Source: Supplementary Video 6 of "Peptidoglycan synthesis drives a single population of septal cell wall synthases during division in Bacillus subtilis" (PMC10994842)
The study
The authors image single molecules of PBP2B, a transpeptidase of the cell division machinery that crosslinks septal peptidoglycan, in live Bacillus subtilis, and ask how its behaviour relates to cell wall synthesis and to the tubulin homologue FtsZ.

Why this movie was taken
It is one of two example movies of cells treated with excess fosfomycin (500 µg/ml), an antibiotic that blocks synthesis of lipid II, the substrate for cell wall synthesis; imaging began immediately after treatment. The cell (Δhag, HaloTag-PBP2B, GFP-FtsZ) stands vertically in an agarose micro-hole, so the division septum lies in the image plane. Rich medium, 30 °C. Single greyscale panel with one septum: bright spots are HaloTag-PBP2B sparsely labelled with JFX554 dye (561 nm, HiLO illumination), so only a fraction of the molecules is visible. GFP-FtsZ was used to find the septum and is not shown. Dye can photobleach. 500 ms exposure, one frame per second; printed clock (min:s) 00:00 to 02:28. Scale bar 1 µm.

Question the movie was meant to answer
How do labelled PBP2B molecules at the septum behave over time when the supply of cell wall substrate is blocked?

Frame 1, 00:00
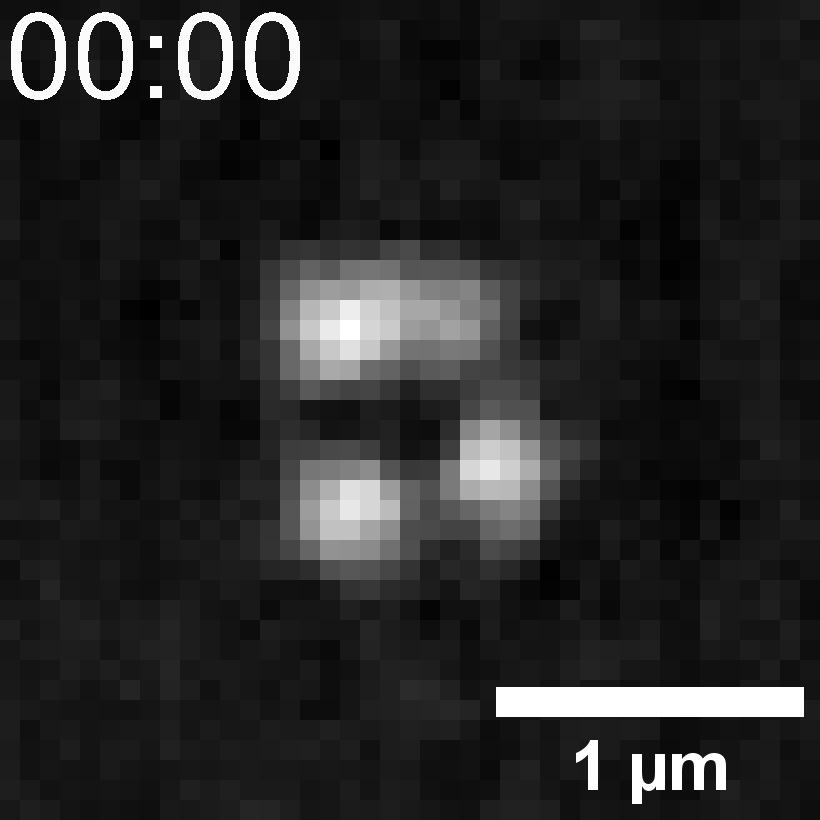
The division septum of *B. subtilis* is built by a membrane-bound machine. FtsZ filaments treadmill around the inner face of the membrane and help organise the site, FtsW polymerises lipid II into glycan strands, and its partner PBP2B crosslinks those strands into the wall outside, so the septum grows inward. In earlier work, PBP2B molecules were seen moving directionally around the septum. The question is what drives that motion: FtsZ treadmilling, wall synthesis itself, or both. Fosfomycin inhibits MurA, an early step in precursor synthesis, so lipid II should run down as the existing pool is used. If synthesis powers the motion, PBP2B should slow or stop; if treadmilling carries it, motion should continue.

At this moment PBP2B is concentrated at the septum: about three bright foci, one with a dimmer extension alongside it, surround a dark centre, roughly 0.7 µm across. This fits enzymes sitting at the edge of a septum that is still open. Because freely diffusing molecules would blur over a 500 ms exposure, these ones are probably bound in the division complex. The gaps need not lack PBP2B, since most copies are unlabelled, and the extended focus may be two or more molecules or one that moved. A single frame cannot yet show whether they are moving.

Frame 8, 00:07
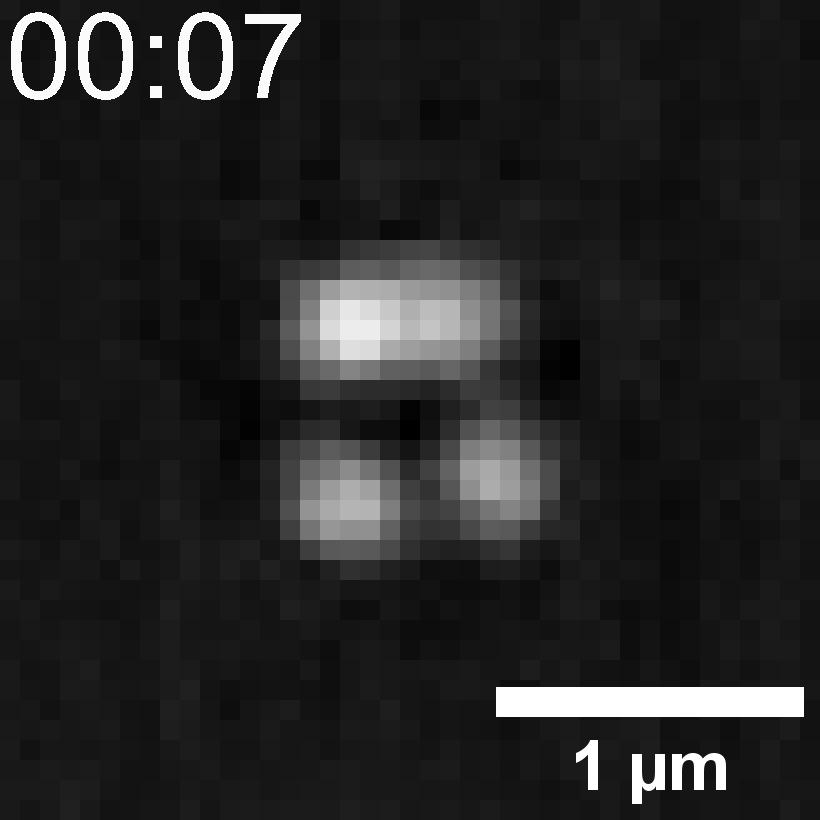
PBP2B stays bound at the septum and makes no clear progress around it in these first seven seconds. Every focus keeps nearly the same position: the centres shift by no more than about 35 nm, close to the limit of what can be judged here, and not in a shared direction around the septum. Treadmilling FtsZ, at the roughly 27 nm per second measured in dividing *B. subtilis* (PMC8079713), would have carried a molecule nearly 200 nm, so these molecules are probably not riding on filament ends. Synthesis-driven motion is slower, perhaps 100 nm in this time, and looks unlikely for these molecules but is still too short a test. Nor can stalling be credited to fosfomycin, because existing lipid II may not have run out.

The dim extension stays put and resolves into a second peak beside its brighter neighbour, which favours separate labelled molecules over one that moved. Brightness rises and falls without any focus vanishing, so there is no clear sign of release or bleaching.

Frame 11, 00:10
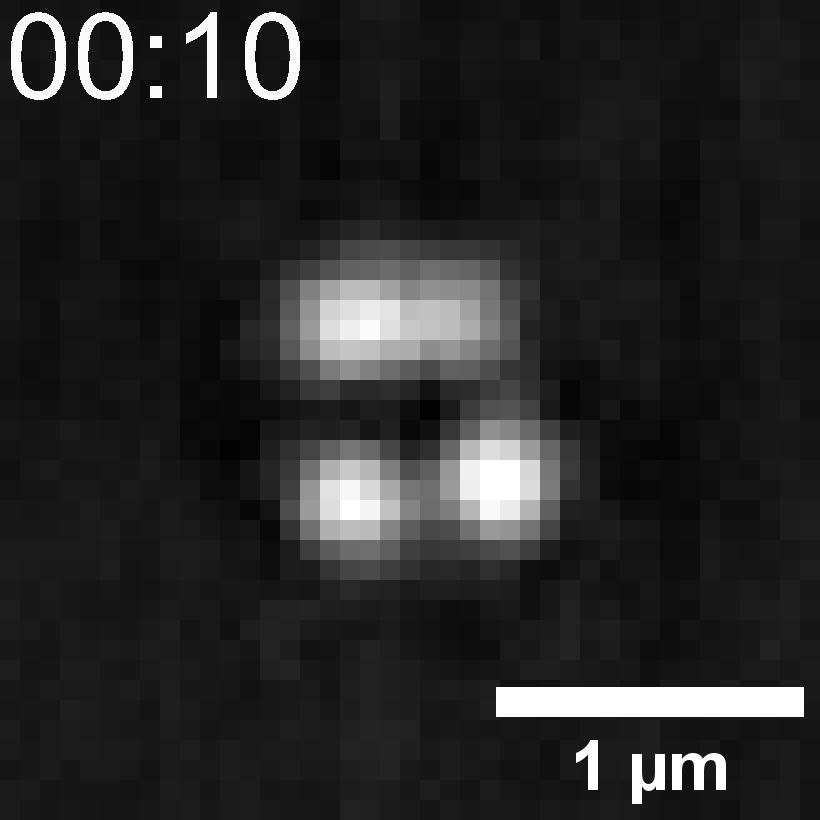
PBP2B remains held at fixed places around the septum. All four peaks, the close pair and the two lone foci, stay within about one pixel (roughly 65 nm) of where they were, with no consistent direction. Three seconds alone would allow only about 45 nm of synthesis-driven travel at speeds reported elsewhere. Added to the earlier seven seconds, though, the near-stillness begins to argue against steady synthesis-driven motion as well. These molecules are probably bound in the division complex but not advancing. Early lipid II shortage could explain that, but without an untreated comparison, pauses that occur anyway remain possible.

The two lone foci brighten steadily while the pair barely changes. Because neighbours on the same side of the septum rise together, a slight tilt or change of focus is more likely than both sites recruiting labelled PBP2B at once, although recruitment cannot be excluded. No focus disappears, so there is no sign yet of complete release or bleaching at any site.

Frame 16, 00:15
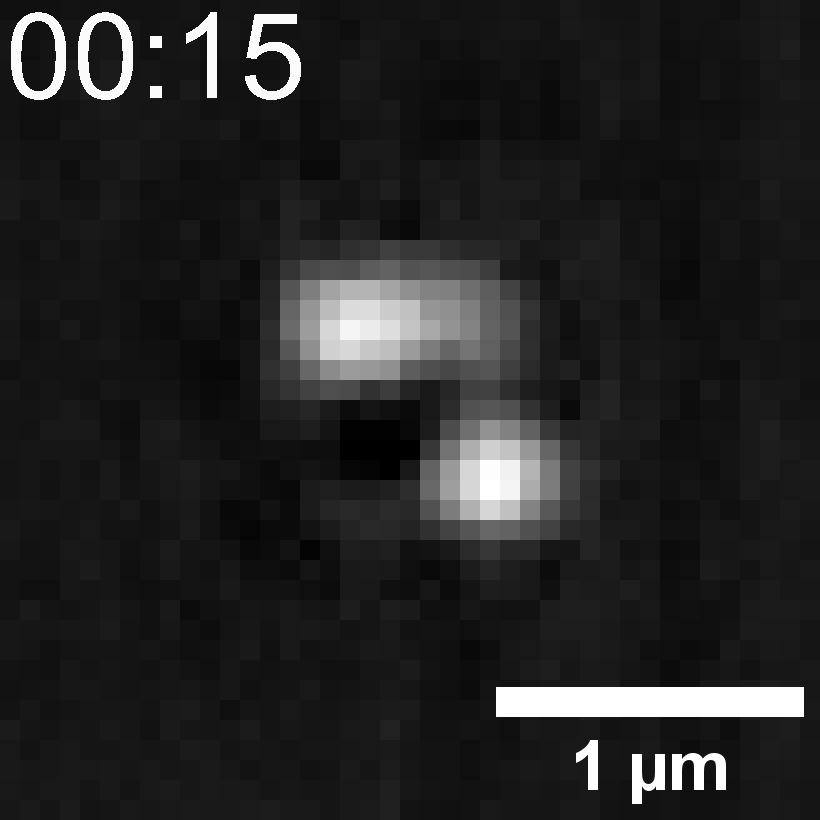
One PBP2B focus is lost from the septum without first moving around it. This lone focus, across from the brighter member of the pair, is at its brightest at 00:13, about half as bright at 00:14 and gone by 00:15. It fades in place and no new focus appears nearby, so the molecule was not carried along the septum. So fast a loss suits one labelled molecule bleaching or unbinding, with the half-bright step perhaps marking loss midway through an exposure, though two molecules lost in turn would look similar. A released molecule would diffuse too fast to see, so the two cannot be separated here. Tilt or defocus is unlikely, since the neighbouring focus stays bright.

That neighbour and the brighter pair member have now held position for 15 s, when synthesis at reported speeds would give roughly 200 nm of travel. This strengthens the case that they are bound but stalled, probably, though not provably, for lack of lipid II. The pair's dimmer member weakens too, but this may be flicker.

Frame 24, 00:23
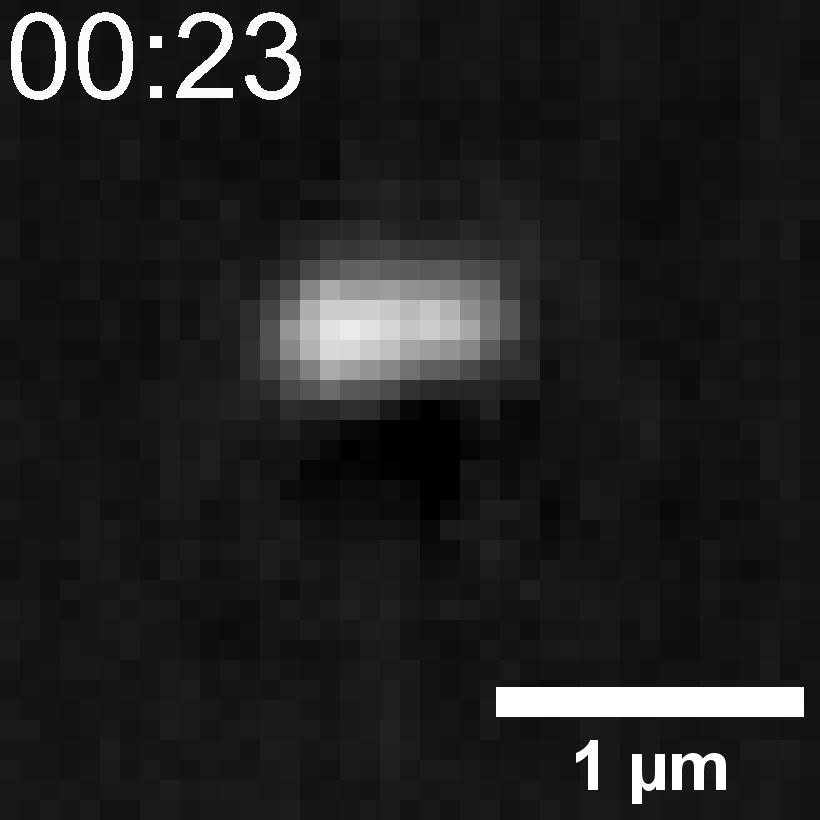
A second PBP2B focus leaves the septum without travelling around it. The remaining lone focus keeps its place and most of its brightness until 00:20, dims at 00:21, is about half as bright at 00:22, and is gone by 00:23. Having stayed within about 40 nm for some 22 s, when reported synthesis speeds would give roughly 300 nm of travel, this molecule was probably stalled in the division complex, and it did not start moving before it was lost. As before, bleaching and unbinding look alike, and the dim step could be loss partway through an exposure or one of two molecules going first.

The close pair stays bound. Both members move by about 30 to 40 nm in the same direction at the end, which is more likely a small movement of the cell than each enzyme advancing. The dimmer member's signal is uneven: it recovers by 00:19, dips at 00:21 together with the other foci, and returns by 00:23, so the weakening at 00:15 was not lasting loss. The shared dip suggests a brief focus or illumination change. Because part of its recovery coincides with the lone focus disappearing, timing alone cannot exclude exchange between the sites, but no focus is seen crossing and the site was already occupied. The persisting pair argues against defocus as the cause of the loss. Stalling fits lipid II shortage, but this movie alone cannot prove it.

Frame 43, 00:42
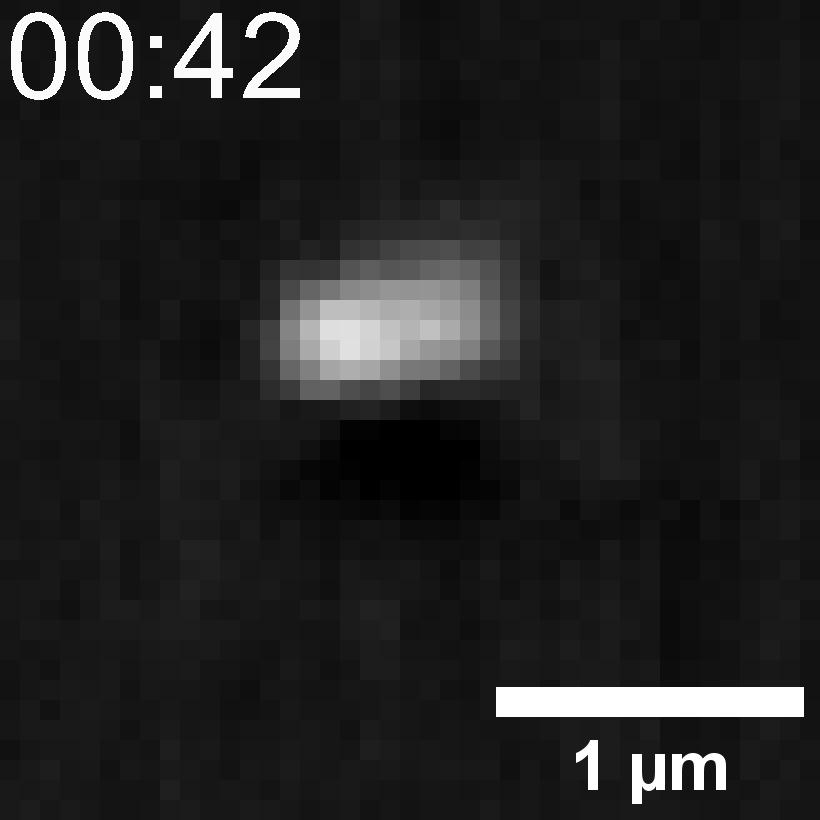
The last two visible PBP2B foci, the close pair, stay bound and stationary for another 19 s. Both keep their places to within about a pixel, and the roughly 0.3 µm between them does not consistently change. Over the 42 s since the start, synthesis at the speeds reported elsewhere would have carried each molecule about 600 nm, over a quarter of the way around this septum. A brief pause now explains the stillness less well, and sustained stalling is more likely. Stalled PBP2B can evidently stay in the division complex for tens of seconds, so losing its substrate, if that is the cause, need not release it at once.

The brighter member flares at 00:32, falls level with its neighbour by 00:36 and partly recovers by 00:42. Its neighbour does not flare with it, so a focus change is a poor explanation; dye fluctuation or a short visit by another labelled molecule is possible. No new focus appears at the emptied sites, but sparse labelling makes this weak evidence against exchange.

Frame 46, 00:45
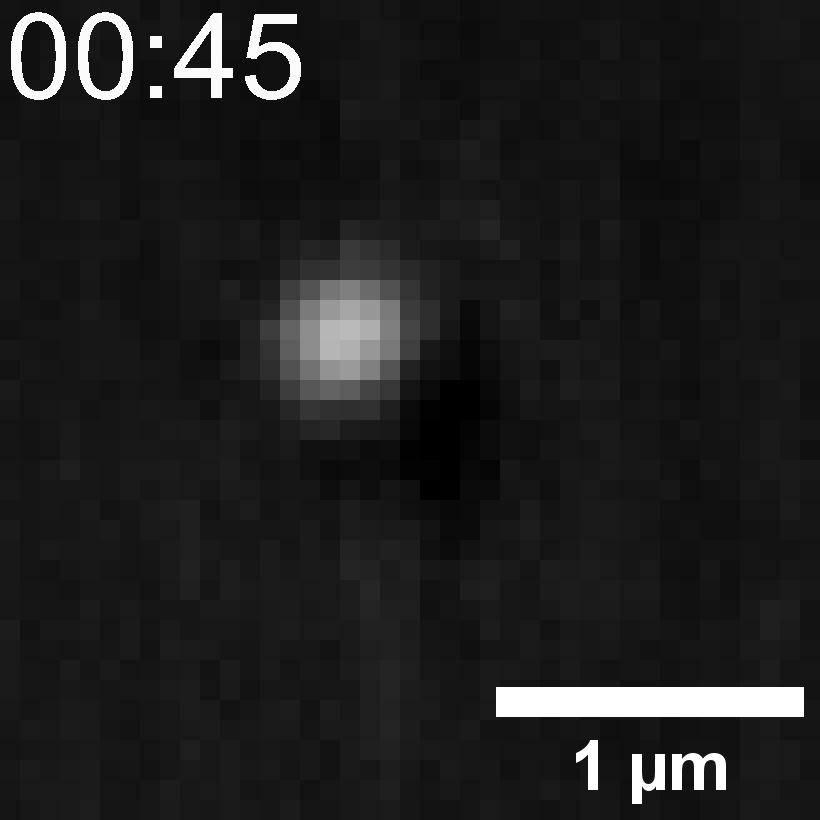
The third PBP2B focus drops out of the septum without first travelling around it. The pair's dimmer member holds its place and brightness through 00:43, fades sharply at 00:44 and is gone by 00:45, after some 43 s bound without advancing. It did not slide into its neighbour, which stays within about a pixel of its place and dims rather than gaining signal. Part of that dimming is probably lost overlap from the vanished neighbour, and the rest could be dye flicker. The one- to two-second loss again suits bleaching or unbinding, so it does not show that substrate shortage releases PBP2B.

One labelled molecule, or a small cluster, remains apparently stalled in the division complex. One correction: the dark patch changes shape as the focus disappears, faster than a septum could remodel, so it is probably partly an image-processing effect and weak evidence for the septal opening.

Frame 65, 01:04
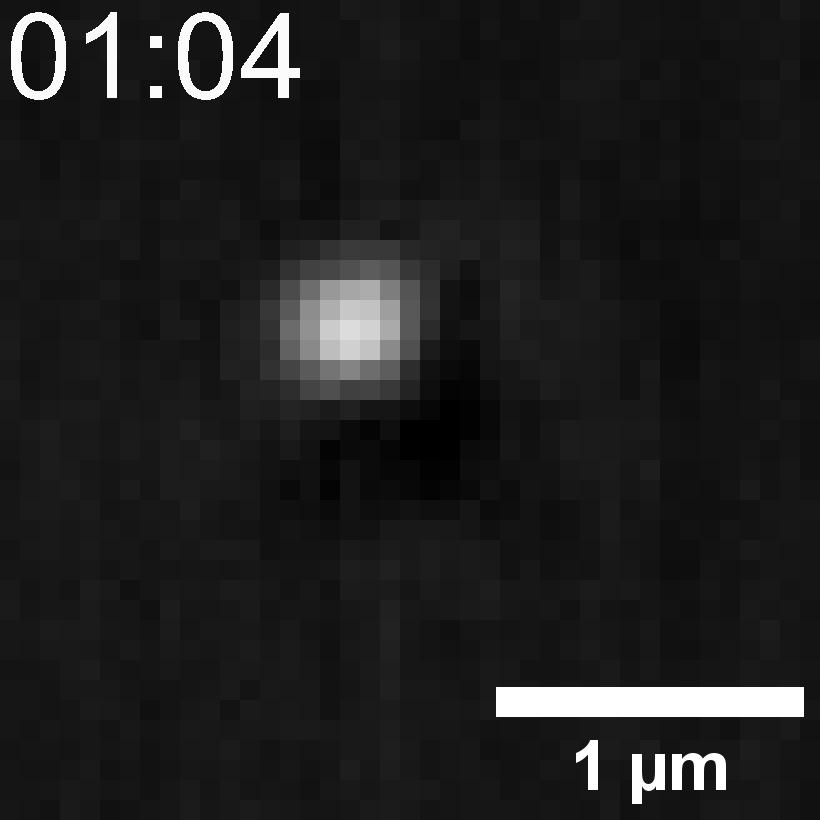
The last visible PBP2B focus stays bound and makes no sustained progress around the septum for another 19 s. It keeps its place until 00:51, makes one small step of about 55 to 70 nm by 00:54, and then stays put again, ending about 40 nm from where it was at 00:45. The step is as fast as directional motion but lasts only some three seconds, and it brings the focus back to within about 10 nm of where it sat in the first ten seconds. A small movement of the cell or a brief advance could both do this; no second focus is left to decide. Over the 64 s since the start, synthesis at the speeds reported elsewhere would have carried it roughly 900 nm, about 40% of the way around a septum this size. This molecule, or small cluster, is therefore probably stalled for nearly all the time it can be followed. Lipid II shortage fits, but a single focus could also be an inactive or trapped complex.

The focus flares at 00:48 and 00:49 without shifting, and falls back by 00:51. Its dimness at 00:45 was thus not lasting loss of a label. The flare could be dye fluctuation, a focus change, or a brief visit by another labelled molecule. No new focus appears elsewhere, though sparse labelling could hide exchange.

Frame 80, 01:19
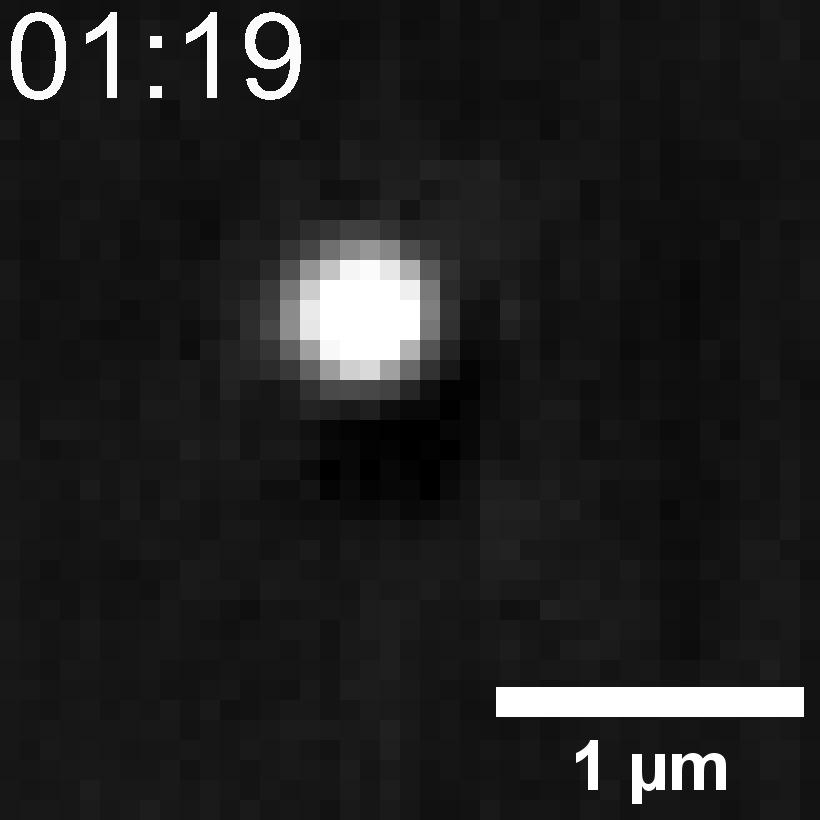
The last visible PBP2B focus stays bound without travelling around the septum, and its signal surges at the end. Its centre ends roughly 50 nm from its 01:04 position, whereas synthesis at reported speeds would have given about 200 nm over these 15 s and about 1.1 µm, half the circumference, since the start. Most of that shift is made gradually between 01:14 and 01:18. A short, slow advance or a slight movement of the cell could cause it, and with one focus left the two cannot be separated. Sustained stalling remains the best reading, with lipid II shortage probable but unproven.

The signal varies little until 01:12, climbs modestly by 01:17, then roughly doubles at 01:18 and 01:19. The focus saturates the display there, so the size of the jump is only an estimate from its unsaturated flanks. Because the small shift began before the surge and the centre does not move during it, the surge is no evidence that a newcomer pulled the centre sideways. A second labelled molecule bound at nearly the same place, dye fluctuation or better focus could each raise the signal. No distinct new focus appears elsewhere on the septum.

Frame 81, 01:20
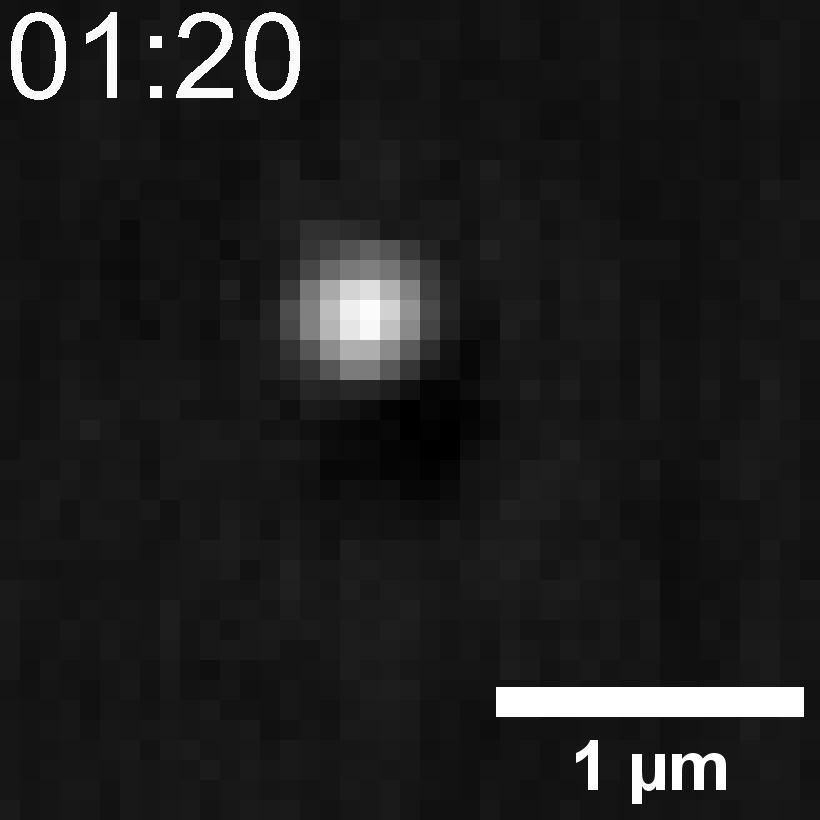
The last PBP2B focus stays bound at the same place on the septum, and its surge ends. The centre remains within about 5 nm of its 01:19 position, although one second would give only about 15 nm of synthesis-driven travel at reported speeds. This step alone therefore tests little, but it gives no sign of renewed motion. The signal falls by about half, judged from the unsaturated edges of the focus, back to the level it had just before the surge.

A doubling followed by a halving, with no change of position, fits a second labelled molecule that bound at the same site for about two seconds and then left or bleached. Dye fluctuation or a focus change remains possible. Whichever is right, the surviving PBP2B still looks stalled in the division complex.

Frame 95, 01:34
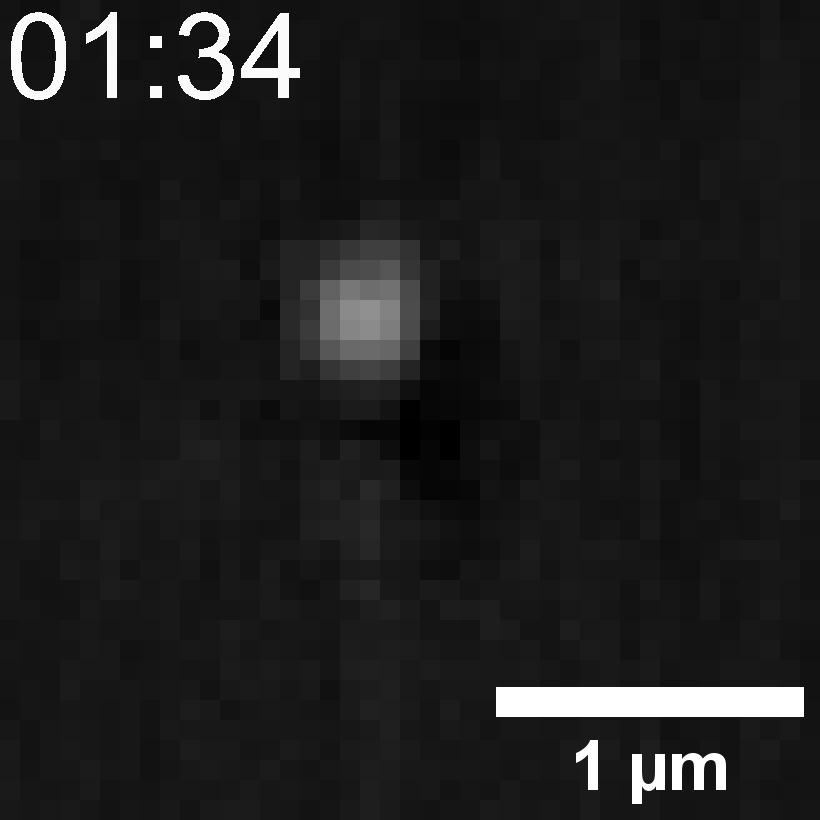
The last visible PBP2B focus stays bound and stationary for another 14 s. Its centre ends within about 10 nm of its 01:20 position, where synthesis at reported speeds would have given about 200 nm. Since the start, that speed would have carried it roughly 1.3 µm, some 60% of the way around this septum. Its net displacement over the whole period is only about 50 nm, reached by small steps back and forth. Sustained stalling remains the best reading, and lipid II shortage a probable but unproven cause.

The signal drops by about a third between 01:20 and 01:22, then holds nearly level until 01:33, so the surge was transient. At 01:34 the focus dims by roughly another quarter to a third in place. In the same exposure a weak, spread signal appears on the far side of the septum, where one focus was lost at 00:15. The pair of changes could mean that the molecule left partway through this exposure and another, or the same one, began to bind there, but the trace is too weak to call bound PBP2B.

